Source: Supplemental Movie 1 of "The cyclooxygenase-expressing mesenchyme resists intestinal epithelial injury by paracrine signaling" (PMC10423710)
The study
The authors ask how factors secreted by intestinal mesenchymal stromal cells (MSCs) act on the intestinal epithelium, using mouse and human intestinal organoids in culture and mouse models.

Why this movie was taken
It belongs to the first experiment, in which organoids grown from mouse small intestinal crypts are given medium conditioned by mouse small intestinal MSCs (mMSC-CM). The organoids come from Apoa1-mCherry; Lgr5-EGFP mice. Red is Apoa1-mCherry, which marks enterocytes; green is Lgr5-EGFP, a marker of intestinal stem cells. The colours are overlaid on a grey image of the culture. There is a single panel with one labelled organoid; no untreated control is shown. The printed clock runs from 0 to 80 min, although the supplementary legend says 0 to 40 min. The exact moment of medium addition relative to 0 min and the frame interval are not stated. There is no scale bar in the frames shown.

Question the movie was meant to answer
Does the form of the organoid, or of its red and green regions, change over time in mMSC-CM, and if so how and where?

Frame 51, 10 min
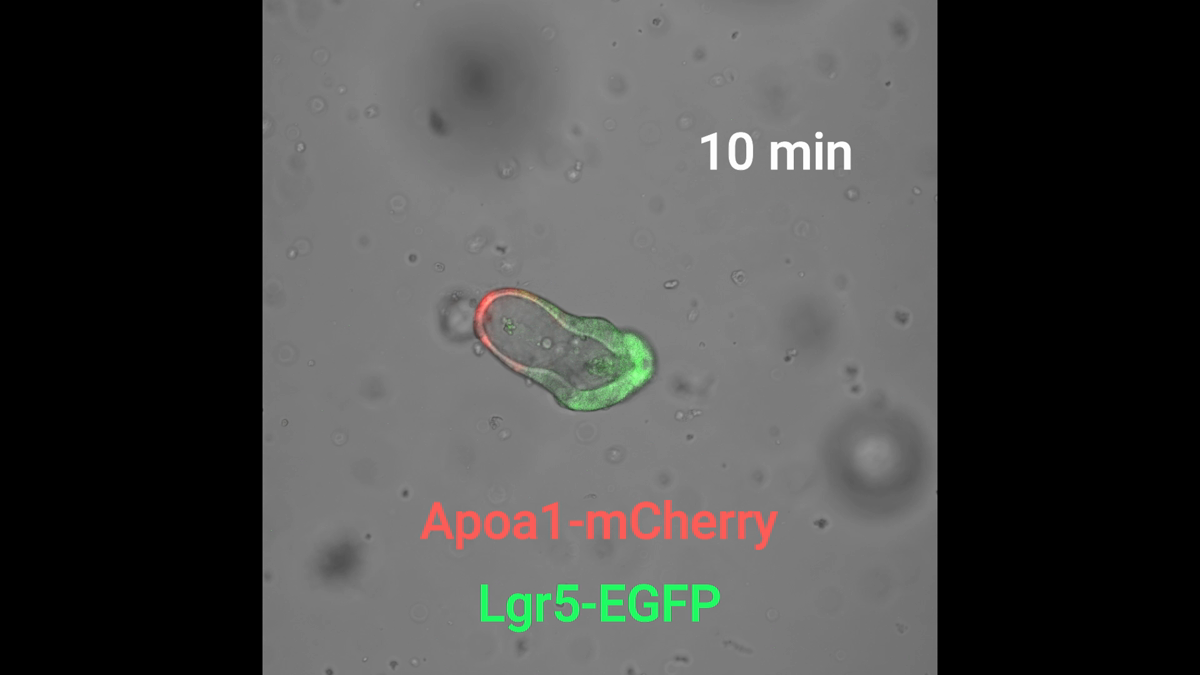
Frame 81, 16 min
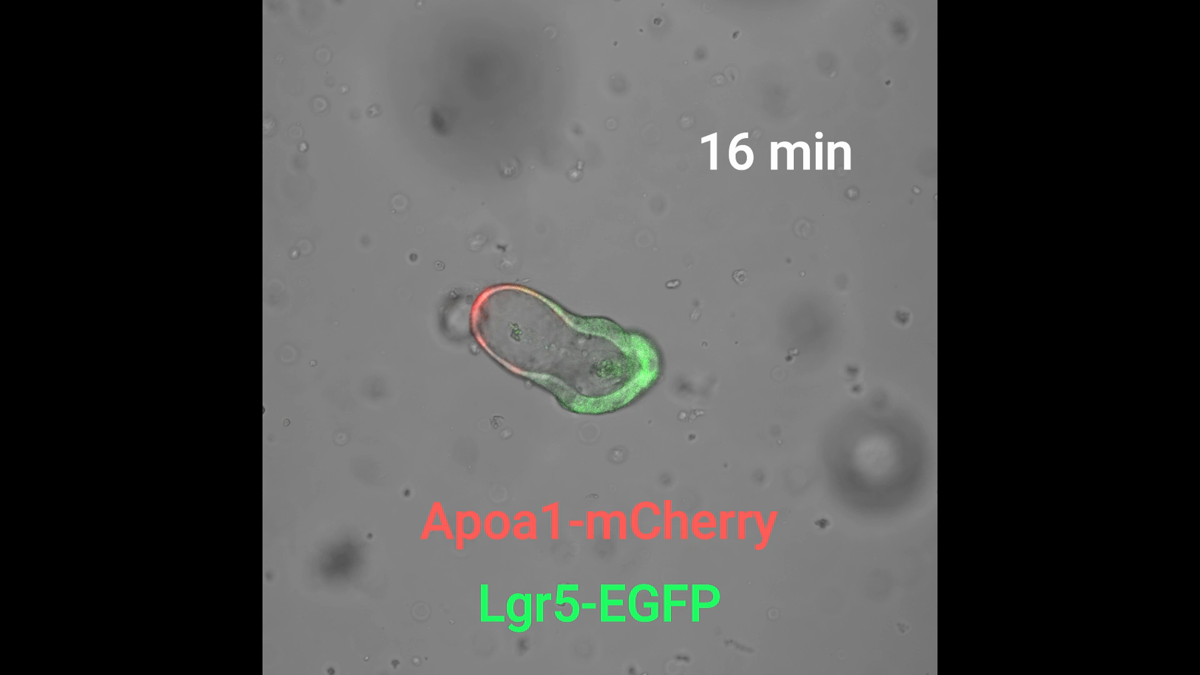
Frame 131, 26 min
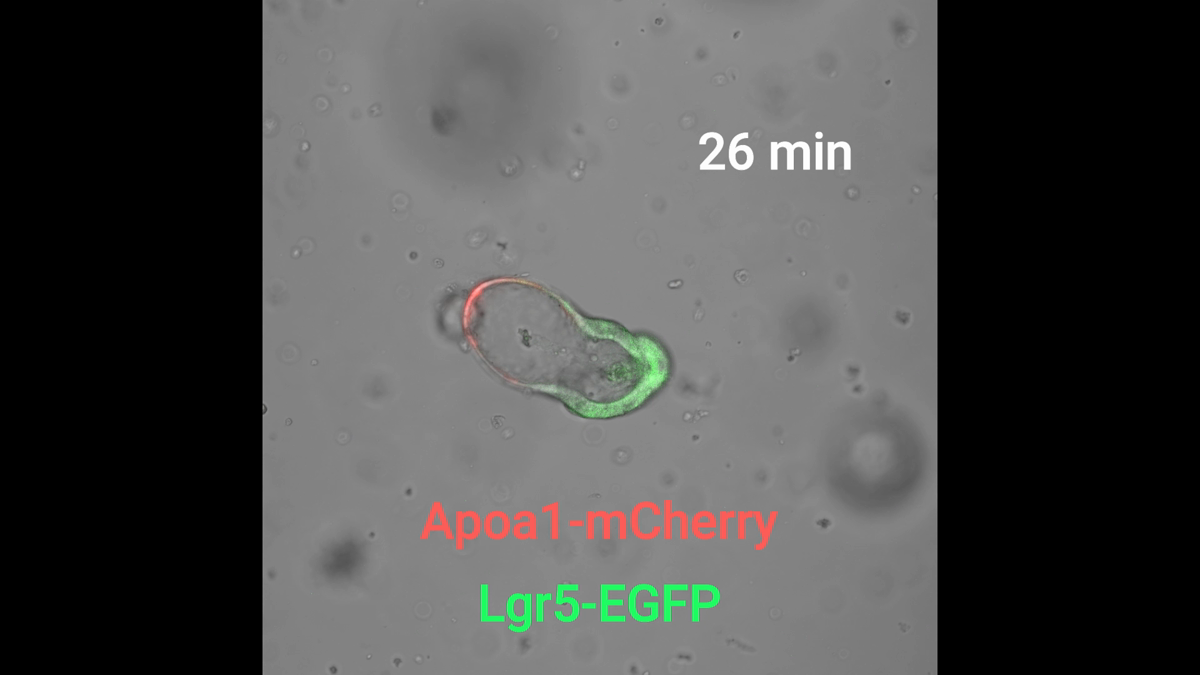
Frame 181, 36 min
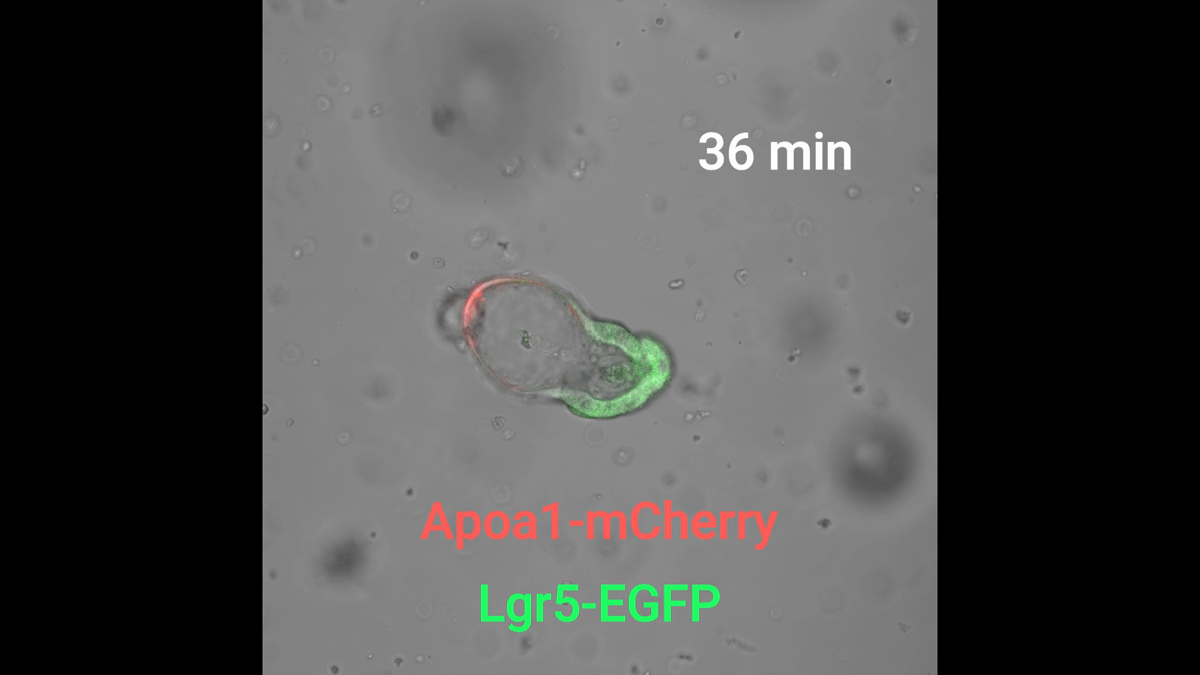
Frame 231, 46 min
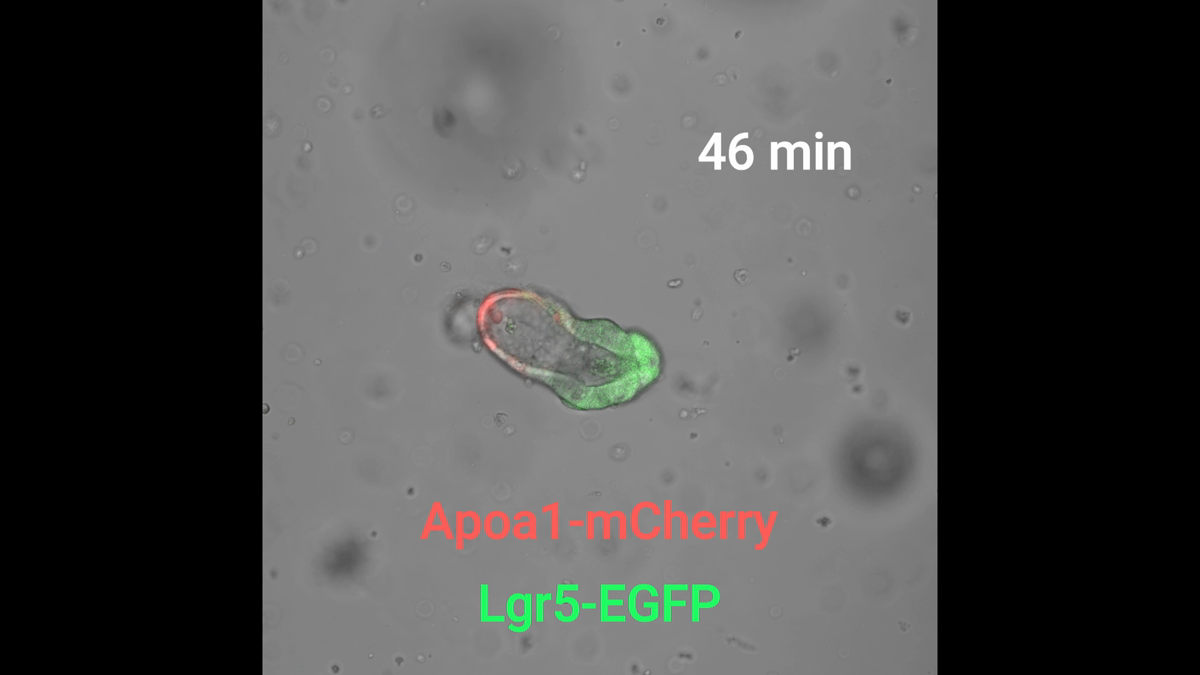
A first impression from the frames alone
The crypt recloses while the enterocyte bulb is still full and growing. Seen: after opening until about 22 min, the EGFP flanks thicken inward from about 26 to 36 min and the crypt cavity narrows, with little change in its outer outline, before the bulb loses any size. Inference: passive yielding to one shared luminal pressure does not predict this. Stem-zone cells may actively shorten their apices, or stretch may trigger myosin recruitment; bending at the neck by the swelling bulb is a passive alternative. Delayed reclosure would mean that the crypt adapts to, rather than merely resists, inflation.

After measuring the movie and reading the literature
Gut crypt narrows again while organoid stays inflated
In one swelling mouse gut organoid (1 of 1 filmed, 1 of its 3 inflations), the stem-cell pocket first opened and its wall thinned, then from about 24 min the wall thickened and the cavity narrowed again while the enterocyte bulb was still full; the cause was not tested.

The tests that would decide the cause (pressure, a myosin reporter or inhibitor, 3D volumes) cannot be run on this film, and the event occurs once: in one organoid, in the first of three inflations. What follows claims no more than that.

When this organoid is inflated by stromal-cell medium, its enterocyte bulb balloons and the Lgr5 crypt is at first pulled open. The crypt then narrows before the bulb deflates. Cavity width rises from 38 to 64.5 px by 22 min and falls to 53.3 at 38 min, while outer width changes only from 97.0 to 93.7. A measure free of line obliquity gives 60.0 at 24 min and 49.6 at 38, with 7 of 8 flank bins thickening. The exception is the upper flank nearest the tip, which thins, so the change lies toward the neck. Lab-frame lines and the apical line in the red/grey image agree.

The bulb's in-focus rim widens from 86 to 99 px by 32 min, then stays flat until collapse near 40 min. 'Full' is right throughout; 'growing' is secure only to 32 min.

Focus is the main worry, because the bulb wall and upper crypt edge blur. Yet luminal vesicles stay visible and both flanks thicken. An off-equator cut of an unchanged spherical shell would leave a 59 px cavity and constant wall area; constant-volume reclosure predicts 56 px and 7% more area; wall area rose 6-7%. Tilt may contribute.

The reader argued that one shared luminal pressure cannot produce reclosure. It can: once a soft bulb is past its pressure peak, a stiffer connected compartment recoils. I favour this passive reading, but the model is unfitted and the flat bulb rim from 32 to 38 min does not help it. Active contraction stays open: at equal bulb width the crypt is narrower on the second inflation (47 against 62 px at bulb width 76). A softened or leaky bulb would do the same, and reclosure did not clearly recur in cycles 2 or 3.

The source paper plots whole-organoid area only; Figs. 1A, 2B and 3D show no such reclosure or cannot show it, and Fig. S1 could not be opened. The nearest work opened, PMC11999871, reports that PGE inflation opens bulged but not budded crypts, with myosin changes in 15-30 min. What remains new is partial reclosure during maintained inflation, seen once. Repeating it in several organoids with a volume series and a myosin reporter, and puncturing the bulb at about 25 min, would separate recoil from contraction.

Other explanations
1. Active crypt adaptation (myosin recruitment or delayed contraction). For: at equal bulb width the crypt is narrower on the second inflation than the first (bulb 76: 61.9 against 47.1); the steepest reclosure occurs while the bulb rim is flat; published myosin responses to PGE inflation occur within 15-30 min. Against: never tested here; the reclosure did not repeat in cycles 2 and 3; a bulb softened or leaking after collapse gives the same history effect; published bulged crypts that open show a LOWER apical-to-basal myosin ratio. About 25%.
2. Focal drift, tilt or off-equator section. For: the bulb wall and upper crypt edge defocus, and near-tip upper flank thins while the neck side thickens, which a tilt could give. Against: vesicles and lower edge stay in focus, both flanks thicken, wall area rises; a spherical off-equator cut explains only 5.2 of 11.2 px, though a non-spherical crypt could be cut more strongly. As main cause about 17%; partial contribution likely.
3. Neck bending or crowding by the bulb. For: thickening is on the neck side of the upper flank. Against: the lower flank thickens as well. About 10%.
4. Cell volume regain after secretory shrinkage: 2D area cannot separate it. About 3%.
Bleaching or display scaling is rejected: local half-maxima are used and the apical line moves too.

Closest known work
PMC11999871 (opened by passages), nearest known: Mechanochemical bistability of intestinal organoids, Nat Phys 2025. Same: PGE-driven lumen inflation of mouse intestinal organoids; bulged crypts open, budded crypts resist; history dependence; crypt myosin changes within 15-30 min; curvature-thickness feedback. Different, and what is left as new: partial reclosure of an opened crypt while the lumen stays inflated, in one organoid; in the passages read, closure goes with lumen shrinkage or development. Its supplementary videos were not seen.
PMC12164025 (not opened; abstract): commentary on that model.
Ref. 22 of PMC11999871 could not be opened (a recalled id, PMC7611267, is not in the collection).
PMC8445475 (not opened; abstract): fluid exchange between embryonic lumens by pressure differences; same physical idea, different system.
PMC10423710 (source; opened): swelling only.

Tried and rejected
Measurements against or unusable: the near-tip upper flank thins by 2.0 px (vertical lines 21 to 17 at offset 40). Two lower-flank bins (38-48 and 72-84) fail to detect the obvious thinning of 0-22 min and are not counted as valid. The cycle-2 echo disappears with the obliquity-free measure. Lines at offset 88 are noisy. The bulb rim is flat from 32 to 38 min and the left rim retreats slightly, 30.5 to 32.5. Skeleton thickness was noisy; convex-hull lumen area agrees in direction (2114 to 1712) but includes debris errors. Polar thickness at the tip is contaminated by debris. Apical-line detector before 24 min jumped. Long-axis red rim at 72-78 min locked onto a luminal spot. Background patches shift by different amounts, so no single stage correction exists; lines were anchored to tip and to lab frame.

